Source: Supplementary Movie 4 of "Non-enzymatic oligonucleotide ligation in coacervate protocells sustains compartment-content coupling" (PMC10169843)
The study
The authors mix short synthetic DNA with azoTAB, a positively charged azobenzene that changes shape with light, to make membrane-free droplets (coacervates) as model protocells. There are no living cells. They study chemical, enzyme-free joining of the DNA strands, and the droplets, under different salt and light conditions.

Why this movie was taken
It is part of the light-cycling tests on a reacting sample. The DNA is DDp, a self-complementary 12-mer with a 3' phosphate, mixed with azoTAB, 200 mM NaCl and the coupling agent EDC. The sample had been reacting for about 28 h through alternating dark, UV and blue periods, and had just been exposed to UV. It is now under blue light, which turns part of the cis-azoTAB back to trans. Single-panel transmitted-light optical microscopy, grey scale, no fluorescent marker. The printed clock runs from 0 to 59 sec over 300 frames, about 0.2 s apart. Scale bar 20 µm.

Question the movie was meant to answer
What happens to the sample, and where in the field, when the light is switched from UV to blue?

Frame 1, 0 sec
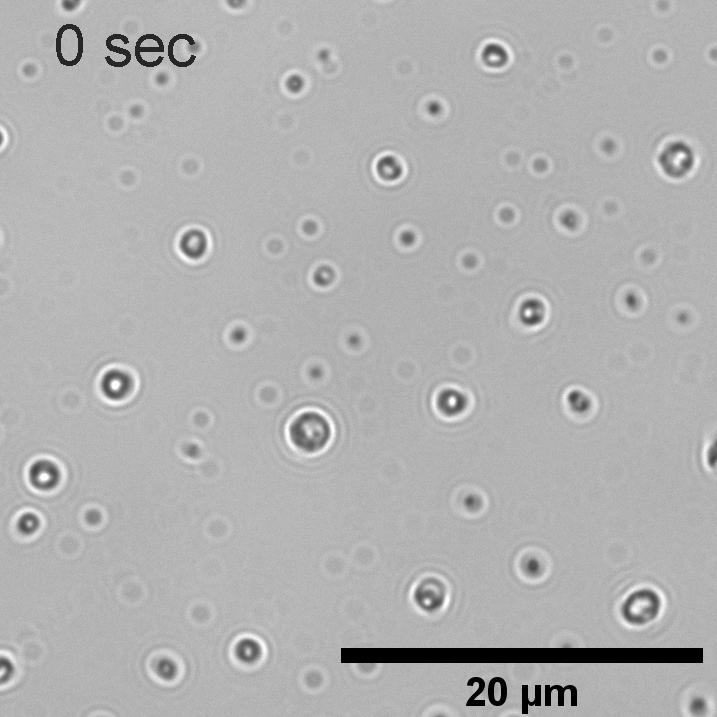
The system is a protocell model with no living cells: droplets held together by negatively charged DNA and positively charged azoTAB. Trans-azoTAB is the flatter, more hydrophobic form, so its tails associate well and it condenses DNA; UV makes the bent, more polar cis form, which binds and condenses nucleic acids less well (PMC13485247). Blue light restores part of the trans population. Meanwhile EDC activates the 3' phosphate of DDp so that it can join the 5' end of a neighbouring strand. Longer duplexes are rods that align into a liquid crystal (LC) when concentrated, and they should hold azoTAB more firmly. The authors describe this reacted sample as LC domains inside an ordinary isotropic (ISO) coacervate. The movie asks where ISO phase condenses once trans-azoTAB returns.

At clock 0 only compact bodies remain, the widest about 2.1 µm, well apart among much fainter spots. They are probably LC domains that survived UV. In the authors' companion UV movie of such a sample, droplets about 8 µm wide lose their outer phase within about half a second and leave the same compact, dark bodies with bright spots. The bright spots are therefore probably the domain's own refraction and internal texture rather than pockets of dilute fluid, although plain transmitted light cannot show molecular order. The faint spots may be smaller remnants of droplets that had little or no LC. The solution between them looks smooth, so dissolved DNA and azoTAB there are not visible.

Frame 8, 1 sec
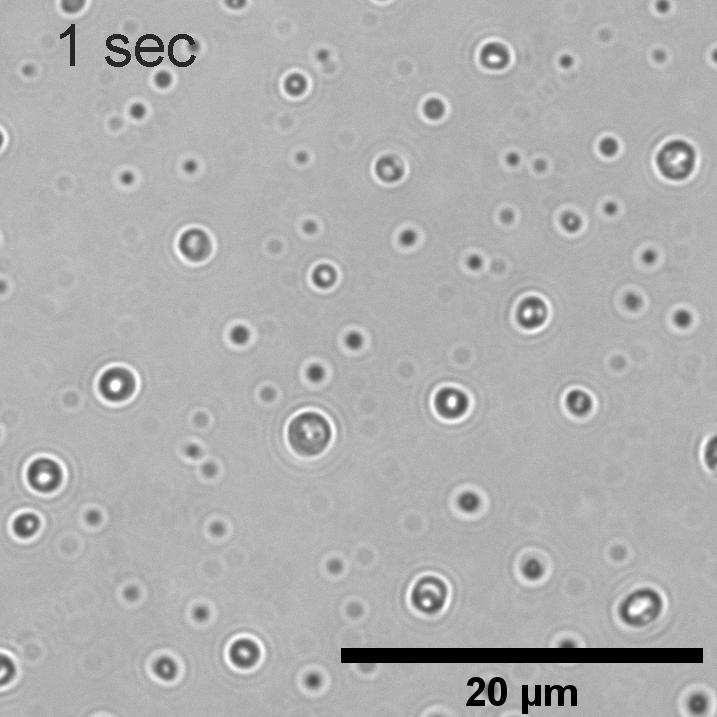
ISO coacervate begins to condense on the surviving bodies, as expected if blue light is restoring trans-azoTAB and its binding to DNA. For the first second almost nothing changes. Then, at clock 1 sec and within a few tenths of a second, many faint spots across the field darken and widen in place while the compact LC bodies gain width and rounder outlines, for example from about 1.5 to 1.7 µm and from 1.7 to 1.9 µm. The shared, sudden onset suggests that the clock 0 bodies survived UV rather than having just re-formed, and that the photochemical switch, not slow growth, sets the start.

The bodies probably take up DNA and azoTAB that UV had released into the solution around them. Because they widen without merging, coalescence is not the cause. A focus shift could add contrast, but some faint neighbours barely change, so it is unlikely to explain everything. The LC bodies keep their bright spots, as expected if ISO phase is being added around them rather than the domains dissolving.

The surrounding solution becomes faintly mottled at the same moment, so some very small new droplets may also be forming there, but far fewer than in an unreacted sample, which in the authors' companion movie fills with new droplets within about 2 s of blue light.

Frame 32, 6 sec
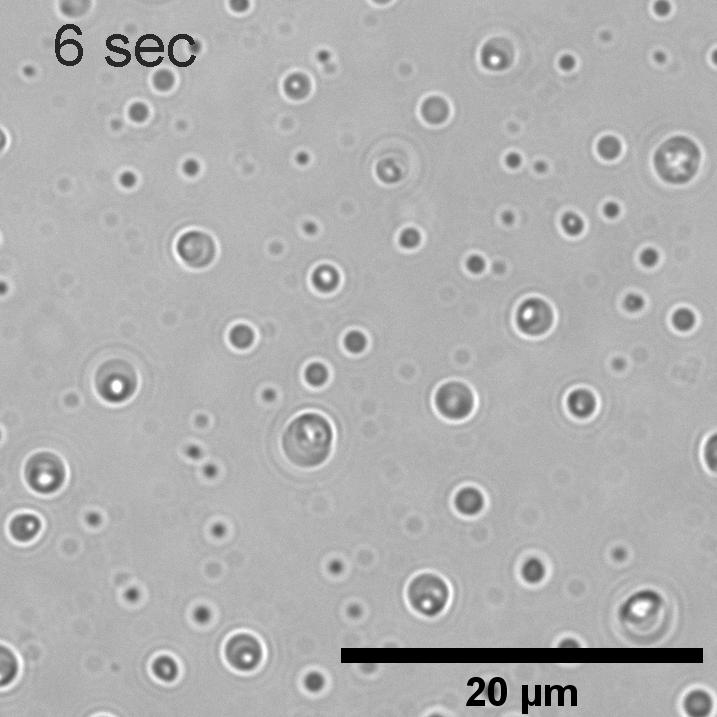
ISO phase keeps condensing around the LC domains, so single bodies become droplets with two parts. Several larger ones enlarge unevenly, gaining a paler region on one side of the darker, bright-spotted body. As the outline expands, the bright spot is left behind off centre, for example from about 0.2 to 0.4 µm from the middle of one droplet as its width rises from 1.7 to 2.0 µm. One-sided growth is expected if the LC domain is only partly wrapped by the new ISO phase, or is fixed to the glass on one side. Growth without contact between neighbours fits continued uptake of DNA and trans-azoTAB from solution; water uptake or spreading on the glass could add to the width.

In the droplet right of the large central one, the bright spot moves off centre and then, near 6 sec, fades within about half a second to a broad, weak patch, while the spots of other droplets persist. The LC domain there probably turned or changed shape as the softer ISO phase surrounded it.

Most small droplets also widen where they sit. A few new faint bodies stick to the glass: one drifts in at upper left near 4 sec and stops, so settling from solution has already begun. No crowd of new droplets appears between the existing ones.

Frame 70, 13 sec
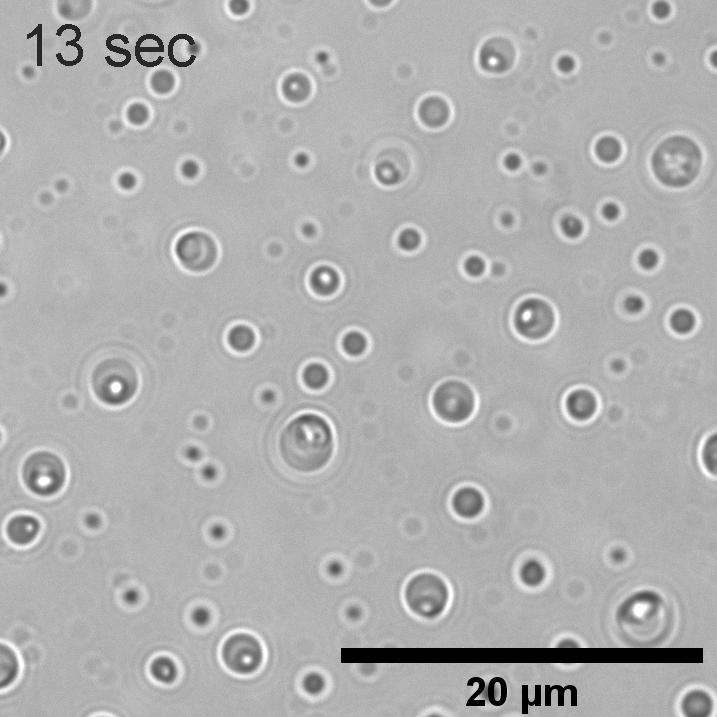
Blue light is still feeding the ISO phase around the LC domains, but the response is now gradual. Many larger droplets widen slightly where they sit, for example from about 2.3 to 2.5 µm, while most small ones barely change. The slowdown is expected as trans-azoTAB approaches its blue-light level and free DNA nearby is used up, though water uptake or spreading on the glass could contribute to the width.

The two-part droplets keep their darker, bright-spotted body and the paler region beside it, and the paler part takes up the growth. The two parts do not mix, which fits coexisting LC and ISO phases of different density. The multi-spotted droplet at upper right also swells as an even, paler rim spreads around its patterned interior, so its LC material is probably several small domains or one with many defects. Focus sags and is partly restored near 12 sec, so small changes in the contrast of these interiors should not be read as material moving.

No broad population nucleates in the solution. Instead single bodies settle: right of the central droplets, a blurred ring tightens and becomes a fixed faint droplet near 7 sec, and another body lands at upper left near 10 sec. Beside that newcomer an older faint spot abruptly darkens near 11 sec, probably because a second settling droplet merged with it. Growth of the larger droplets is smooth, so merging is not its main cause.

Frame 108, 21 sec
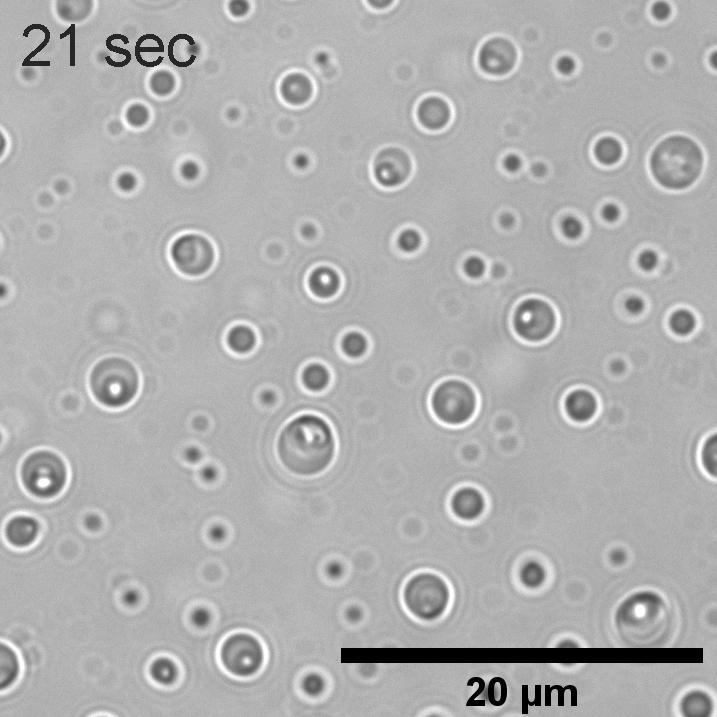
The LC domains remain inside their droplets as the ISO phase approaches its new size. Established droplets grow by only about 0.1 µm, for example from 2.5 to 2.6 µm and from 3.0 to 3.1 µm in the largest central one. Near 14 to 15 sec many outlines sharpen together in a focus correction, which makes the paler ISO region easier to see as one smooth body with the darker LC domain lying at its edge. The small two-part droplet in the upper centre shows this well: its dark, bright-spotted part keeps its place, and the pale part gains a crisp outline without mixing with it. The lower-right droplet likewise keeps a bright-spotted body and a paler cap. Persistent separation over these seconds fits two phases in coexistence rather than fresh material still blending in.

Several faint droplets join the glass from solution. Below the droplet right of centre, a small bright body moves in near 14 sec and is a fixed dark spot within about half a second; another wanders in over about a second near 19 sec and stops almost touching an older one; a third lands at upper centre near 21 sec. Their resolved approaches show settling and adhesion, not nucleation on the glass. Larger blurred bodies pass without sticking.

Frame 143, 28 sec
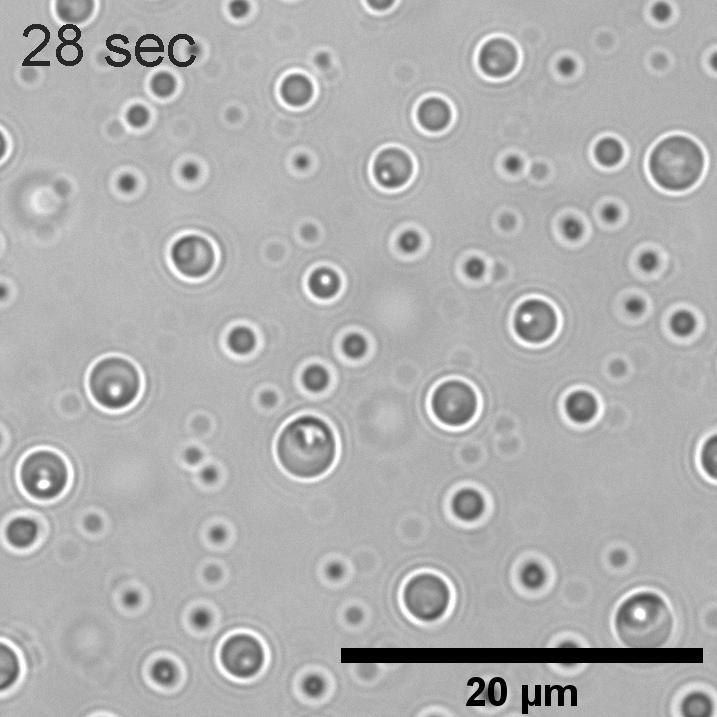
Droplet growth has nearly levelled off, suggesting that most of the fast uptake of DNA and returning trans-azoTAB into the ISO phase is over, although slow exchange could continue unseen. For most of this interval sizes barely change. The LC domains and their bright spots persist, including the two-lobed pattern in the biggest central droplet, so blue light has rebuilt ISO phase around them without dissolving them.

Near the end, large droplets sharpen together while many small ones pale within about a second. Opposite changes by size point to a focus shift, probably upward toward the middles of large droplets resting on the glass. The step gives the lower-right droplet a sharper outline, but its dark, bright-spotted body still sits against a paler region, so the two-part structure is real even though its edge contrast depends on focus.

Near 25 sec, in the lower left, a small bright body moves onto a faint fixed droplet, which is abruptly darker in the next frame and stays so. The two probably fused, which means that small droplets can remain fluid enough to merge. A larger blurred body in the upper left travels several micrometres and becomes more compact, probably a droplet sinking from the solution above. No local nucleation is evident.

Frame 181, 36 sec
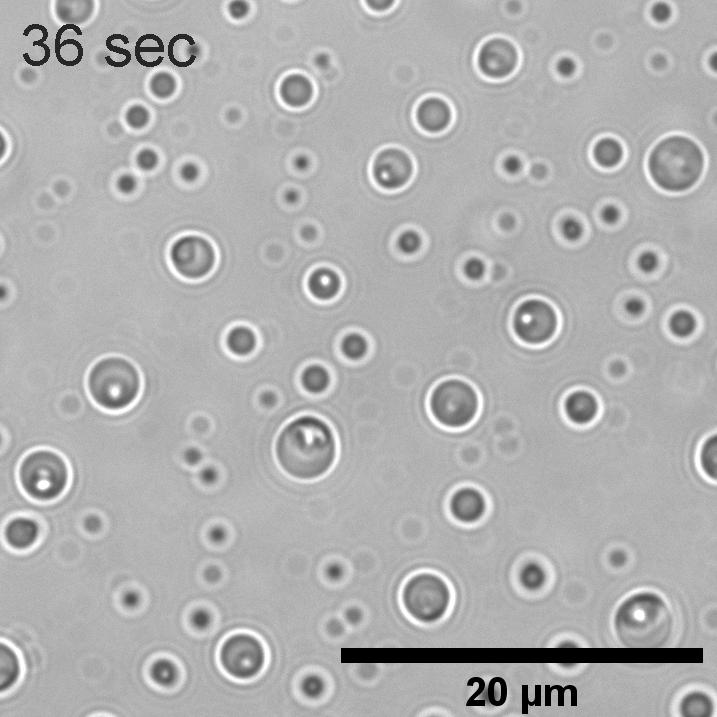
The ISO phase is close to a plateau, and droplets settling from solution now both stick to the glass and fuse with droplets already there. In the upper left, a small body lands near 29 sec. The larger blurred body then wanders over it, tightens to a bright spot, and at 32 sec lies as a separate dark body beside the small one. A frame later, about 0.2 s, there is only one droplet, about 1.1 µm wide where the small one was 0.7 µm. That is fusion: two liquid surfaces met and relaxed to one sphere faster than the frames resolve, so this material, probably ISO, has low viscosity. The merged droplet stays separate from an older neighbour it nearly touches, so adhesion or a thin film of solution can still hold droplets apart.

The droplet right of the large central one probably gains material the same way. A suspended body passes over it and lies against its edge near 34 sec, then is gone, and the droplet is left wider, about 2.50 µm instead of 2.43 µm, an increase equal to a droplet of roughly 1.1 µm. Other small bodies land in the upper left near 32 sec and at lower centre near 34 sec, both after visible approaches.

Otherwise established droplets hardly widen, and their LC domains persist, including the two-lobed one. Whether the arrivals formed under blue light or survived UV remains unknown.

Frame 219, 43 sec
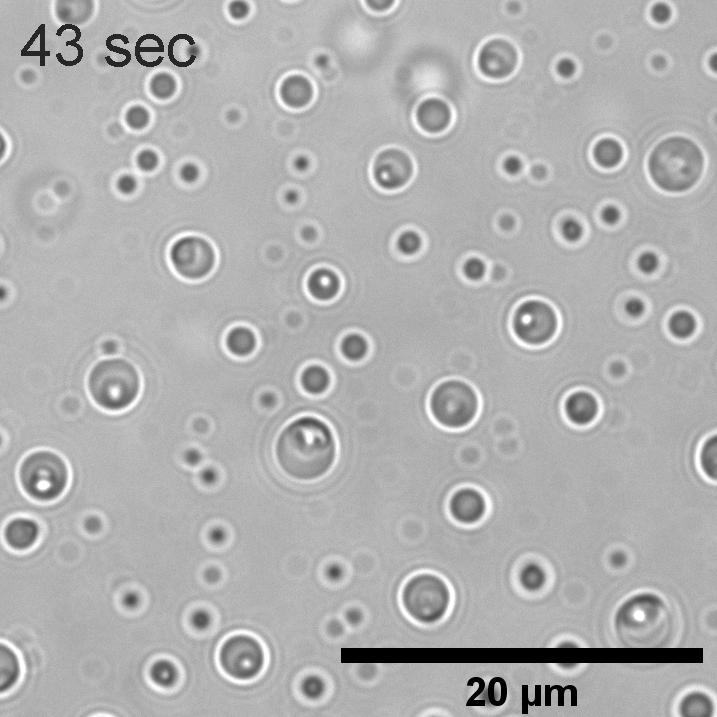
The droplets on the glass stay at their plateau while settling still adds an occasional member. A blurred body comes down beside the large left-hand droplet, and within about 0.2 s, near 37 to 38 sec, it is a small dark droplet touching that droplet's rim. It then holds its place for more than 5 s without fusing, at about 0.75 µm wide. Contact alone is therefore not enough for fusion here; early adhesion to the glass or a thin film of solution may keep the surfaces apart. A fainter body drifts in near the middle and fixes by about 42 to 43 sec. Both approaches are visible, so these are arrivals rather than local nucleation.

Other blurred bodies, probably suspended droplets, wander and fade without landing, and new ones pass over the upper centre and left. Solution droplets therefore do not all stick on first approach.

Established droplets show no clear growth. Each two-part droplet keeps its dark, bright-spotted LC domain against a paler ISO region, including the two-lobed domain of the central droplet and the lower-right one. With uptake finished and the two parts still distinct, LC and ISO appear to be stable coexisting phases at this blue-light composition.

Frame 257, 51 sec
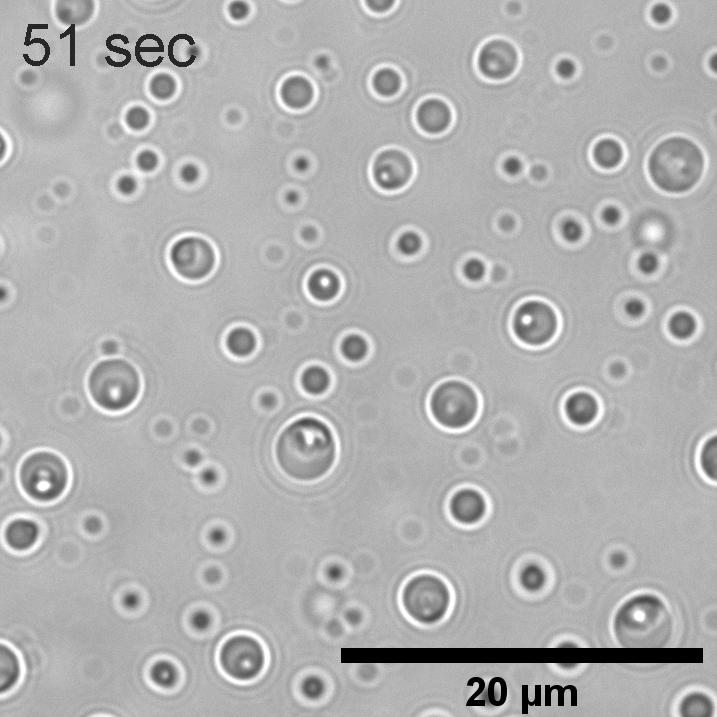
The clearest landing so far shows that the attached population gains fully formed droplets from the solution. In the upper centre, one of two blurred bodies becomes a bright spot by 44 sec, tightens and wanders a few micrometres, then turns dark at 47 sec and stays put. It arrives at about 1.5 µm wide, similar to established neighbours, so it did not nucleate there; sinking plus Brownian motion probably brought it down, and adhesion probably stopped it. Its even interior, with no bright spot, fits a droplet made mostly of ISO phase. It remains separate from the nearby droplet.

A much fainter body settles beside the small droplets left of the central large one near 46 sec, after passing through focus just before. Other suspended droplets keep wandering without landing, and one comes into view on the right by 51 sec.

Attached droplets show no clear growth, and the LC domains keep their bright spots beside the paler ISO phase. The lower-right droplet seems to gain a sharper edge, but other large droplets sharpen with it near 48 sec, so this is a focus correction and not relaxation or spreading.

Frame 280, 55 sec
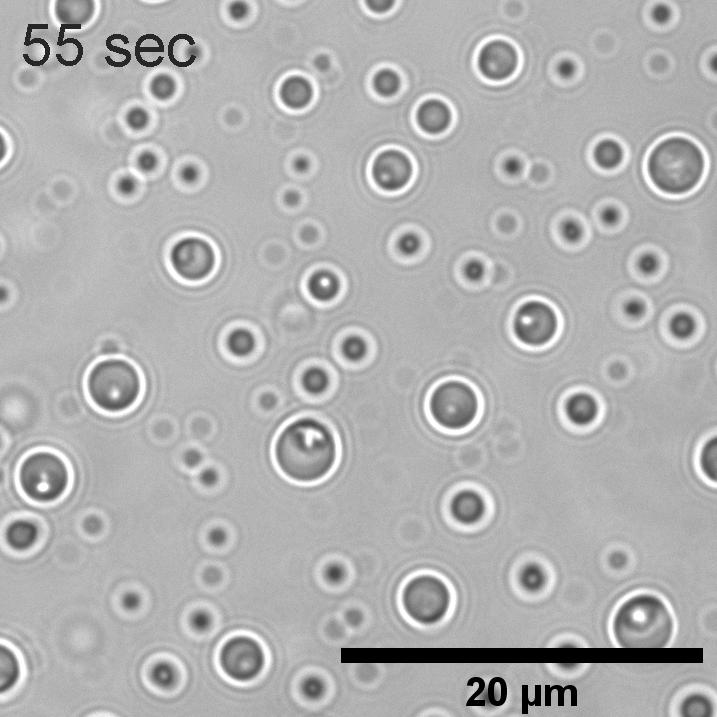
A suspended droplet fuses with an attached one. Beside the small droplets at lower centre, a blurred body tightens to a compact bright spot and circles the uppermost of them for about a second and a half. At 52 sec the spot touches that droplet's edge; in the next frame, about 0.2 s later, the spot is gone and the attached droplet is darker and wider, about 1.1 µm instead of 0.95 µm, and stays so. The gain equals a droplet of roughly 0.8 µm, which fits complete merging. So not every close contact ends in adhesion side by side: some arrivals are still fluid and free enough to coalesce, and settling adds to droplet size as well as number.

A second bright body on the right also tightens but then drifts away toward the edge of the field without landing, so Brownian motion can still carry a droplet off before it sticks.

Apart from such mergers, attached droplets stay at their plateau. Near 55 sec, large droplets abruptly gain sharper edges while small ones pale, repeating the focus step seen at 28 sec. The lower-right droplet then shows a complete round outline with its dark, bright-spotted LC domain at one side of a smooth, paler ISO phase. A bright spot in an upper-centre droplet weakens in the same step, so the visibility of domain texture depends on focus. The two-lobed domain persists. No new nucleation is visible.

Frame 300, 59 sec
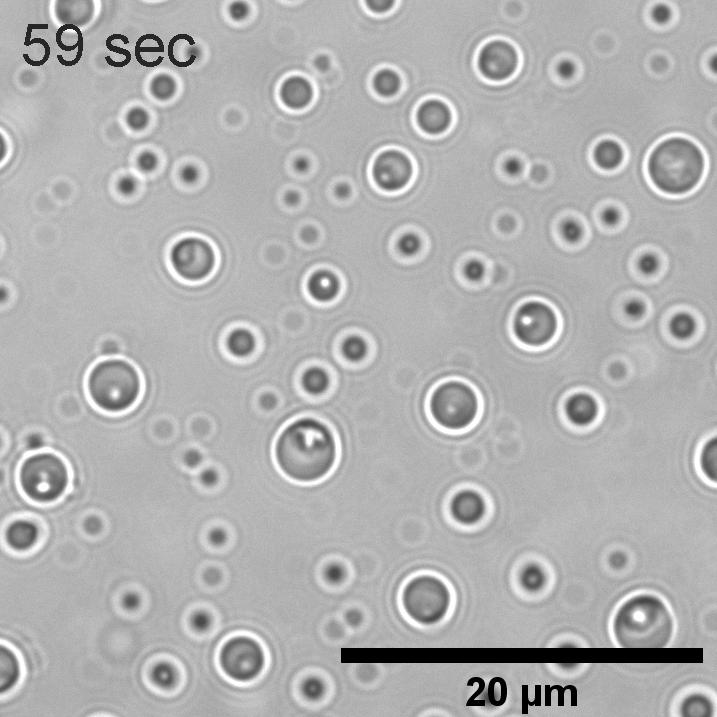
The movie ends with ISO phase at its plateau around persistent LC domains, while the glass still collects droplets from solution. The clearest landing is on the left: a blurred droplet above the large bright-spotted one tightens to a bright spot by 56 sec, turns dark against its neighbour's rim a frame later, slides a short way along it and then holds still. The touching sides look flattened for the last two seconds, yet the two do not fuse, so adhesion, or a thin film of solution between them, probably keeps them apart. A second small droplet arrives in the upper centre, where it is seen about half a micrometre away one frame before it stops, so it too came from solution. At lower left, suspended droplets come near focus and wander off without sticking.

With focus now steady, the two-part droplets are easy to read: dark, bright-spotted domains, including the two-lobed one, sit at one side of smooth, paler, rounded droplets and do not change. The rounded outline shows that the ISO phase is fluid, while the domains keep shapes of their own. Overall, blue light's visible effect was rapid regrowth of ISO coacervate on bodies left after UV, mostly in the first 13 sec, consistent with returning trans-azoTAB binding DNA. Later gains came mainly from settling and occasional fusion, which need not depend directly on light.

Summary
This cell-free protocell model depends on attraction between negatively charged DNA and positively charged azoTAB. UV makes the bent cis form, which weakens condensation; blue light restores enough trans form to strengthen it. EDC may have joined DDp strands into longer rods. The authors describe the reacted sample as liquid-crystal (LC) domains that outlast UV, around which isotropic (ISO) coacervate re-forms in blue light. This movie shows the two-part structure but neither the joining nor the molecular order.

At 0 sec the field holds compact, dark bodies with bright spots, probably LC domains, and many fainter spots. At 1 sec, bodies across the field abruptly darken and widen in place. A paler phase grows around the domains, often on one side, so the domains end up off centre. The largest central droplet widened from about 2.1 to 3.0 µm by 13 sec and 3.2 µm by 28 sec, then stayed level. Domains and paler phase remain distinct to 59 sec. From about 4 sec, suspended droplets settled and stuck, and a few fused with attached droplets, as at 32 and 52 sec. Several focus corrections (near 12, 14, 28, 48 and 55 sec) alter edges and interior contrast without changing this structure.

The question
Largely answered. After the switch, condensate re-forms mainly on bodies that survived UV: the 0 and 13 sec frames show a paler phase added around dark, bright-spotted bodies and many faint fixed spots enlarged in the same places. The 28 and 59 sec frames show a plateau with both phases present. No widespread new population fills the field, unlike the authors' companion movie of an unreacted sample, where droplets appear everywhere within about 2 s of blue light. A weak mottling of the solution begins at the same moment as growth, so some small droplets may also form there, and later arrivals come from solution by settling. Whether those formed under blue light or survived UV is unknown, because only one plane is in focus. This movie has no dark control, so blue light is the likely cause rather than a proven one.

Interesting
First, LC domains seem to act as seeds. In the companion UV movie, droplets of reacted sample lose their outer phase in about half a second and leave the same kind of bright-spotted bodies; here the outer phase returns to such bodies. Material richer in long DNA may thus keep its place through light cycles while shorter DNA is released and recaptured. I am confident about the regrowth sites, less so about which DNA sits where. Labelled long and short strands, imaged over repeated cycles, would test it.

Second, the new ISO phase grows on one side and does not mix with the domain. Partial wetting would explain this, as would a domain stuck to the glass; I cannot tell which. Polarised-light imaging with focal stacks would locate the LC phase and the contact line.

Third, contact has different outcomes. A 0.7 µm droplet became 1.1 µm at 32 sec and a 0.95 µm one became 1.1 µm at 52 sec, each within one 0.2 s frame, yet a droplet that landed against the large left-hand one near 38 sec was still separate at 59 sec. Adhesion before contact, or differences in composition, could decide between them. Tracking many landings on passivated and bare glass would test this.

